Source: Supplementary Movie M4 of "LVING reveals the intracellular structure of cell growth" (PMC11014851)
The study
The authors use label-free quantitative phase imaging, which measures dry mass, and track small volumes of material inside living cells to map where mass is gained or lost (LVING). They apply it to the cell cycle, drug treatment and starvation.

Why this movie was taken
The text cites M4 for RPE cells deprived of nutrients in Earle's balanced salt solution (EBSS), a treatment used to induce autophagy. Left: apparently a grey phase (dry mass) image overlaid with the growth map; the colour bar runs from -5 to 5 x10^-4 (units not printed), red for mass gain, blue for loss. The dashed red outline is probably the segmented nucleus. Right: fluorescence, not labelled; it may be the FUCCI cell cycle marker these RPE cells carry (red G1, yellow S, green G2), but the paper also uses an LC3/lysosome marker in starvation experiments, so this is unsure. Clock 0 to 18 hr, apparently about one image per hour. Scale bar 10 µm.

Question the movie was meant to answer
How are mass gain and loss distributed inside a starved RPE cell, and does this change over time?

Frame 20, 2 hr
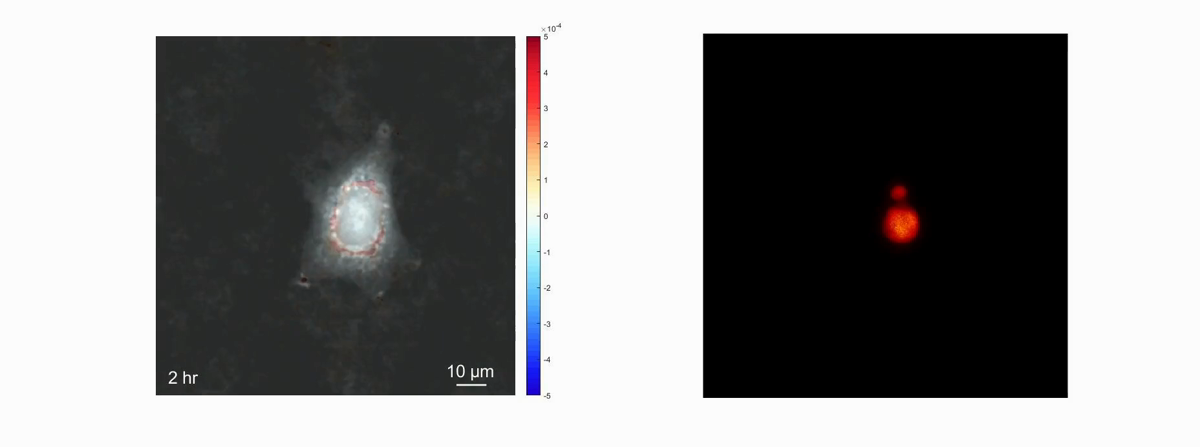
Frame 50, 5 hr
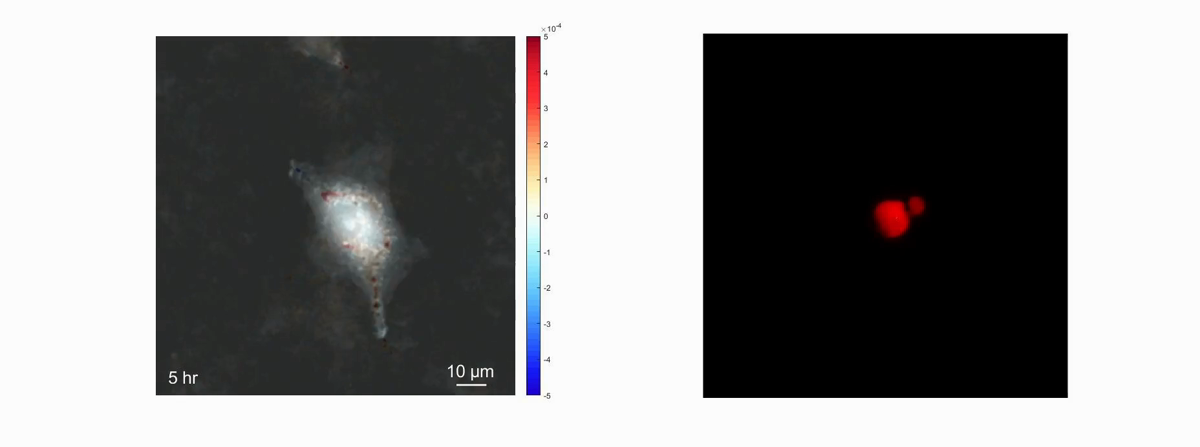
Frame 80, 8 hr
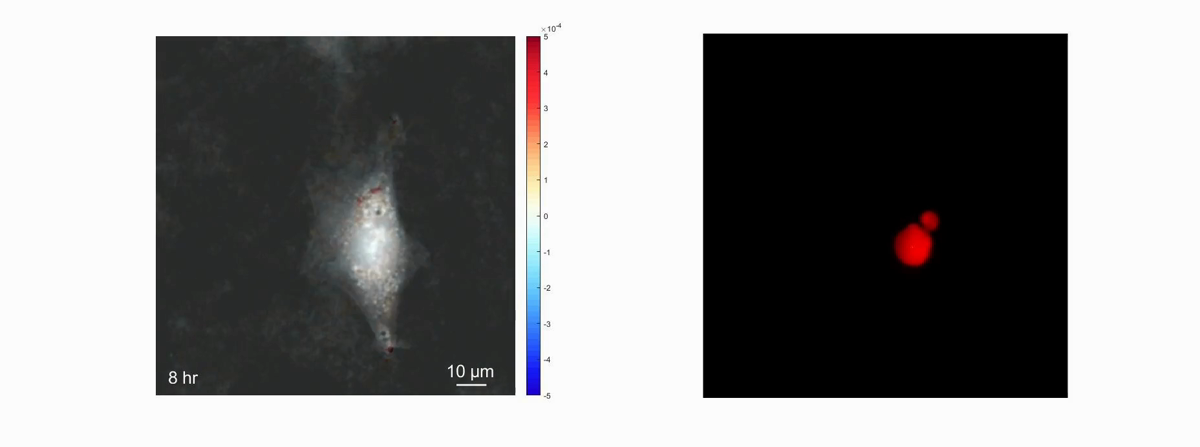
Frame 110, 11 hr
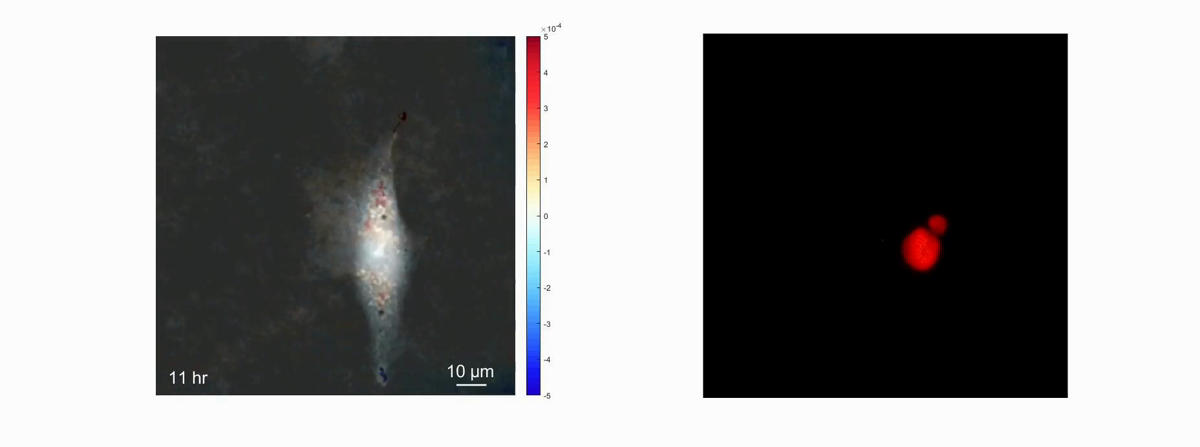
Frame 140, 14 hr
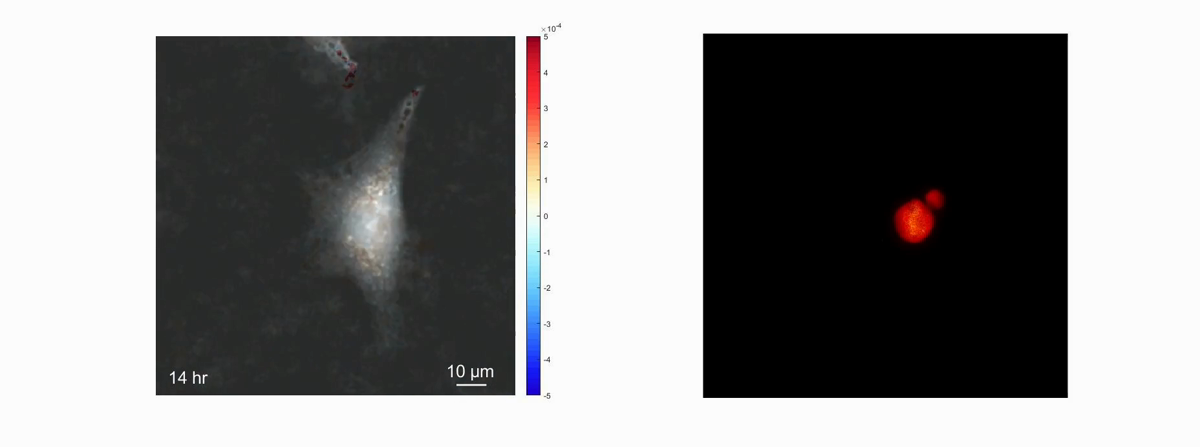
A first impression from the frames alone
Gain appears repeatedly at spots the cell edge reaches 1-2 hr later, and one such spot turns to loss on arrival. Seen: a gain speck at 1 hr lies where a corner with a gain tip stands at 2 hr. A streak at 3 hr lies where the arm is at 4 hr. Specks at 3 and 4 hr lie where the second tip stands at 5 hr, and that tip then shows loss and has lost its dense end by 6 hr. A speck at 12 hr lies where the neighbour's tip is at 14 hr. So the map probably fits mass over a forward time window and reports future arrival and departure, which goes beyond the single edge artefact in the notes. Fainter leading filopodia are an alternative. Perinuclear values may also describe the next hours rather than the displayed one.

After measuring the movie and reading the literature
Growth specks beside cells show later arrivals
In the two movies of RPE cells, red 'mass gain' specks on empty ground beside the cell mostly mark places the cell edge reaches within the next two hours, so they show cell movement and not new material being made.

A starved RPE cell pushes out and withdraws thin arms. The growth map drawn over it shows small dark red 'gain' specks on bare ground beyond those arms. The first reader noticed that the cell later arrives there and guessed that the map is built from later time points. The timing supports that guess; the code could not be run, so the mechanism remains inferred.

In M4, 18 specks lay clear of the cell. Phase there was at background before; two hours later 94% were covered. Of 16 testable both ways, 15 were occupied only afterwards and none only before; counted by still, 9 of 10 (p=0.004). In reverse, ground that dense material first reaches after 1 or 2 h carries gain in 4 and 11% of pixels, after 3 h 0.45%, after 4 h none. The fed RPE cell in M1 gives the same cut-off (8.6, 11.4, 0.02, 0%) and 15 of 18 stills, although 17 of its 93 specks were never reached. The MCF7 movies lean the same way without significance, so the claim is limited to two RPE movies. Fluorescence and phase agree at zero lag: the map runs ahead, not the picture.

The claim that one spot 'turns to loss on arrival' needs correction. The blue patch at 5 hr sits about 7 px inward of the earlier speck, and its phase drops only by 7 hr. A wider test does support loss before departure: thin material leaving two hours later carries loss in 29% (M4) and 23% (M1) of pixels, against 4 and 7% where it stays. In M4, however, departures at three hours still show 19%, which a strict two-hour window does not predict.

The paper supplies the likely cause: overlapping 2-h windows and volumes followed from their initial time point. Empty volumes swept by the edge would then show a steep slope. The earlier velocimetry paper reports larger errors toward flat edges. I found no statement of the stamp or mention of off-cell gain, though specks are visible in Figs 2 and 4. Fig S9a, labelled 2 hr, is the movie's 0 hr still, but S9b does not fit a 2 h offset.

Faint real filopodia are not fully excluded. A map pasted one still early would look identical. Interior growth gave no usable signal.

So the observation is real and the reader's reading is probably right, but the biology is ordinary: an edge-arrival artefact of a declared window. Gain outside moving edges should not be read as synthesis.

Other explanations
1. Faint filopodia or matrix already there and truly growing: about 5%. Against: specks are at background level 1 and 2 h before; the speck centre has median G 19 v background 42 at the time itself, but the overlay darkens it, so sub-noise material is not excluded; the cut-off after +2 h is not expected. For: tips do extend along these lines. The needed test, raw phase or a membrane stain at 1 min intervals, could not be run.

2. Residue left by the cell: about 1%. Against: vacated pixels carry 0-0.8% gain; 0 of 16 M4 and 2 of 93 M1 specks were occupied only before.

3. Window centred on the displayed still: about 3%. Against: recent steps before the still do not correlate with growth, and arrivals at +2 h are marked as much as at +1 h.

4. A centred 2 h map pasted one still early: cannot be told from a forward window with these files, because both use the same two hours. The statement 'map describes the next 2 h' holds either way; why it does so is untested.

5. Noise or background drift: under 1% for the specks. Drift exists (tints at 10-12 hr) and accounts for off-cell 'loss' in M4, not used.

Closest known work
PMC11014851 (source, opened): 2-h windows and start-point control volumes; does not state the stamp or off-cell gain.
PMC9005622 (QPV, Pradeep and Zangle 2022; passages opened), nearest independent paper: velocity error rises toward flat, featureless cell edges, and the displacement range is given 'outside of the very fast moving podia'. Same class of cause (edge tracking error); differs in measuring velocity, not growth, with no look-ahead specks.
PMC7721808 and PMC11605245 (abstracts only): compartment dry mass, and optical edge signals; neither treats this.
Left as new: only the measured lag and sharp cut-off, and that off-cell specks are arrivals.

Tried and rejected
Interior correlation: the +1 step looked positive (M1 0.28) but was mirrored by a negative 0 step, as expected from overlay darkening; with the current still left out, values were not clearly above shuffled (M4 0.088±0.041 v 0.062; M1 0.045±0.046 v -0.010), so no perinuclear claim. Mean phase under edge-loss spots peaks at lag 0 and falls on both sides, so by itself it does not tell forward from centred. D(+1)-D(-1) alone failed in M1 (0.004±0.045). M2: no on-cell loss, few specks. M3: loss covers 34% even where material stays, its specks did not exceed controls in a check, and it has a +4 h bump of 2.4%; neither MCF7 movie supports or refutes. In M4 at threshold 20 only 4 stills remain (p=0.13). Pixel percentages are not independent samples. Scripts in checks failed and gave no result.

